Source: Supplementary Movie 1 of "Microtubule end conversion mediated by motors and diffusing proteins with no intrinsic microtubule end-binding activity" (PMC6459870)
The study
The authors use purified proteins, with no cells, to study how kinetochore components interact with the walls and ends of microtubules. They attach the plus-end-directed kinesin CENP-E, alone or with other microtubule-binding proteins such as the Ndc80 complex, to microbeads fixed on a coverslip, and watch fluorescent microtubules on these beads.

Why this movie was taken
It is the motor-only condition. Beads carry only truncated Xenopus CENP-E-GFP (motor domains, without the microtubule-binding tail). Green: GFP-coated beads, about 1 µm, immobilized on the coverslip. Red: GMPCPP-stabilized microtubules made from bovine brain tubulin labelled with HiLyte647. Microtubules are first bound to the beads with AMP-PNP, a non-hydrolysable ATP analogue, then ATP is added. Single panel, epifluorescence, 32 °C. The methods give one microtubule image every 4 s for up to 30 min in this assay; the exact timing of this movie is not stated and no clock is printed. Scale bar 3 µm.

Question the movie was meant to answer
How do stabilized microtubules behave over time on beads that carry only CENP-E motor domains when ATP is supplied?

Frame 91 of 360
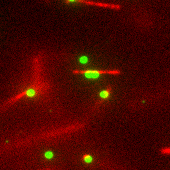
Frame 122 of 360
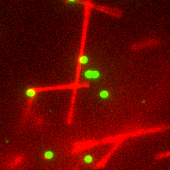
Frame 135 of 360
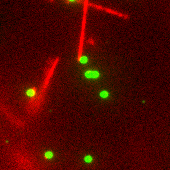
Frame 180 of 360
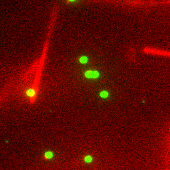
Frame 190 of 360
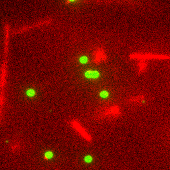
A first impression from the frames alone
One bead may move two microtubules at once at roughly tenfold different speeds. Seen: a filament runs through the left bead at frame 103, with about 2.7 µm below it and a similar length above. A downward projection recurs at 113, 122, 124, 134 and 144, reaching about 4 µm by 122 and about 6 µm by 144, when nothing is visible above the bead. This fits one filament of about 5.5-6 µm sliding at roughly 0.08 µm per frame to its end. Meanwhile another filament crosses the same bead at nearly 1 µm per frame (about frames 113-118). Inference: if it is one filament, speed is set locally by the motor patch or filament, not by ATP or by the bead as a whole. The notes treated the frame 143 contact as new and brief.

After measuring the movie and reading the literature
Two microtubules on one bead, mismatched speeds
In one pair on one motor-coated bead, a microtubule nearly stopped close to its trailing end while another slid past quickly; moments earlier the first had been at least as fast as the second, so this looks like pausing and uneven gliding and not two fixed speeds.

First, the limits. This is one pair of microtubules on one bead in the only motor-only movie. Polarity, motor number and motor activity at each contact cannot be measured, so the cause is untested.

A bead covered with CENP-E motors should slide any microtubule that touches it until the trailing plus-end arrives, and then usually let go. The first reader suggested that one bead moved two microtubules at once at tenfold different, locally set speeds. The pair is real. Two steady speeds are not.

The slow filament is a single one. It lands near frame 98, keeps its angle and a length of about 6.5 µm in 17 of 19 measured frames, and leaves at 145; the other two frames are overlapped by other filaments. The bead is still and no frames repeat.

Its speed changes. It slides at about 0.2 µm per frame until about 108-110, then creeps at about 0.02 for more than 30 frames; two measuring methods, and keeping or dropping masked frames, agree on this. The crossing filament changes the other way, from 0.13 at 105-110 to about 1.0 at 113-118, checked on both of its ends, and then pauses with its trailing end at the bead. So at 105-110 the "slow" filament was 1.5 to 2.4 times faster. The tenfold contrast exists only once it has stalled.

The simplest account is ordinary gliding plus a pause near the trailing end, which the paper reports for CENP-E alone: a quarter of ends are retained briefly, and most are lost within 2.5 minutes. With the assay's 4 s spacing, assumed for this file, the stall lasted 2.1-2.4 minutes. Two facts count against a pure end pause: the stall starts with the tip still about 1 µm beyond the bead edge, and the second filament was slow well before its end arrived. Stuck or few motors may contribute; uneven, pausing motion is already described for truncated CENP-E.

What survives of the reader's idea is narrow. In this pair, on one bead in one buffer, neither ATP nor the bead as a whole fixes instantaneous speed. A stable property of the patch or filament is not shown.

Movie 2 contains a similar pair, one still and one creeping then gliding, but with Ndc80 present, and movie 9 one by eye with EB1. The paper's Fig. 5a pictures such beads. I found no same-bead speed comparison for CENP-E alone. I score it a new case of a known kind, of low interest.

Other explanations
1. Fixed local difference in motor patch or filament sets speed (about 10-15%). FOR: same bead and ATP, ratio >10 at 113-118. AGAINST: the order reverses; A is the faster at 105-110 and both change speed at least sevenfold.
2. A held on its wall by inactive or AMP-PNP-locked motors (about 15%, may also contribute to the main explanation). FOR: stall begins before the tip reaches the bead edge; truncated CENP-E motility is reported as heterogeneous. AGAINST: A landed near frame 98, long after ATP if frames are 4 s apart; assay averages are alike without AMP-PNP. Untested directly.
3. Different filaments replacing one another (<3%). AGAINST: continuity, angle, length in 17 of 19 frames.
4. Drift, repeated frames, focus (<2%). AGAINST: fixed bead, no duplicates. A's leading end does leave focus, so only the trailing tip was used for speed.
5. B driven by something other than this bead. B meets a third filament at 116-123, but its acceleration began by 111-113. Unlikely.

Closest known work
NEAREST: PMC6459870 (opened; source): same assay, CENP-E-only end pauses and average speeds; Fig. 5a pictures beads holding one gliding and several still MTs, with CLASP2 or EB1 present. What is left: one measured motor-only pair whose speed order reverses.
PMC8905165 (opened; human CENP-E): truncated motors pause within runs, 16-389 nm/s, and it says truncated Xenopus CENP-E was also reported to be heterogeneous. Differs: single molecules, human protein, not two MTs on one bead.
PMC6510761 (opened in passages; kinesin-1): motors bind and unbind along gliding MTs; no correlation of instantaneous speed with bound-motor number, which counts against motor number as a simple cause. Differs: other motor, flat surface.
PMC3108588 (opened in passages; kinesin-1): poor passivation gives patchy, slow or absent motility. Differs: surface-wide effect.
PMC3424228 (search result only): theory of few-motor gliding.

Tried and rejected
Automatic tracking of A's leading end failed in many frames because it leaves focus. A's tip readings at 124-131 jump to 1.2-2.5 µm because B lies over it; they are masked readings, and keeping them leaves the creep at 0.020 ± 0.009 but noisier. The wide-angle kymograph of B mixed in other filaments. My first movie 2 static-tip measurement hit its search limit; repeated without that limit in a check. My first statement that the two speeds were equal at 105-110 was too simple: one method makes A 2.4 times faster. Early frames of the main movie show several filaments on the left bead, too crowded to track and possibly still in AMP-PNP washout. B's 2.1 µm backward jump at 124 could be an end-to-wall reversal, which the paper shows with EB1; single event, not pursued. Six literature searches found no paper on two MTs on one bead; they cover titles and abstracts only.

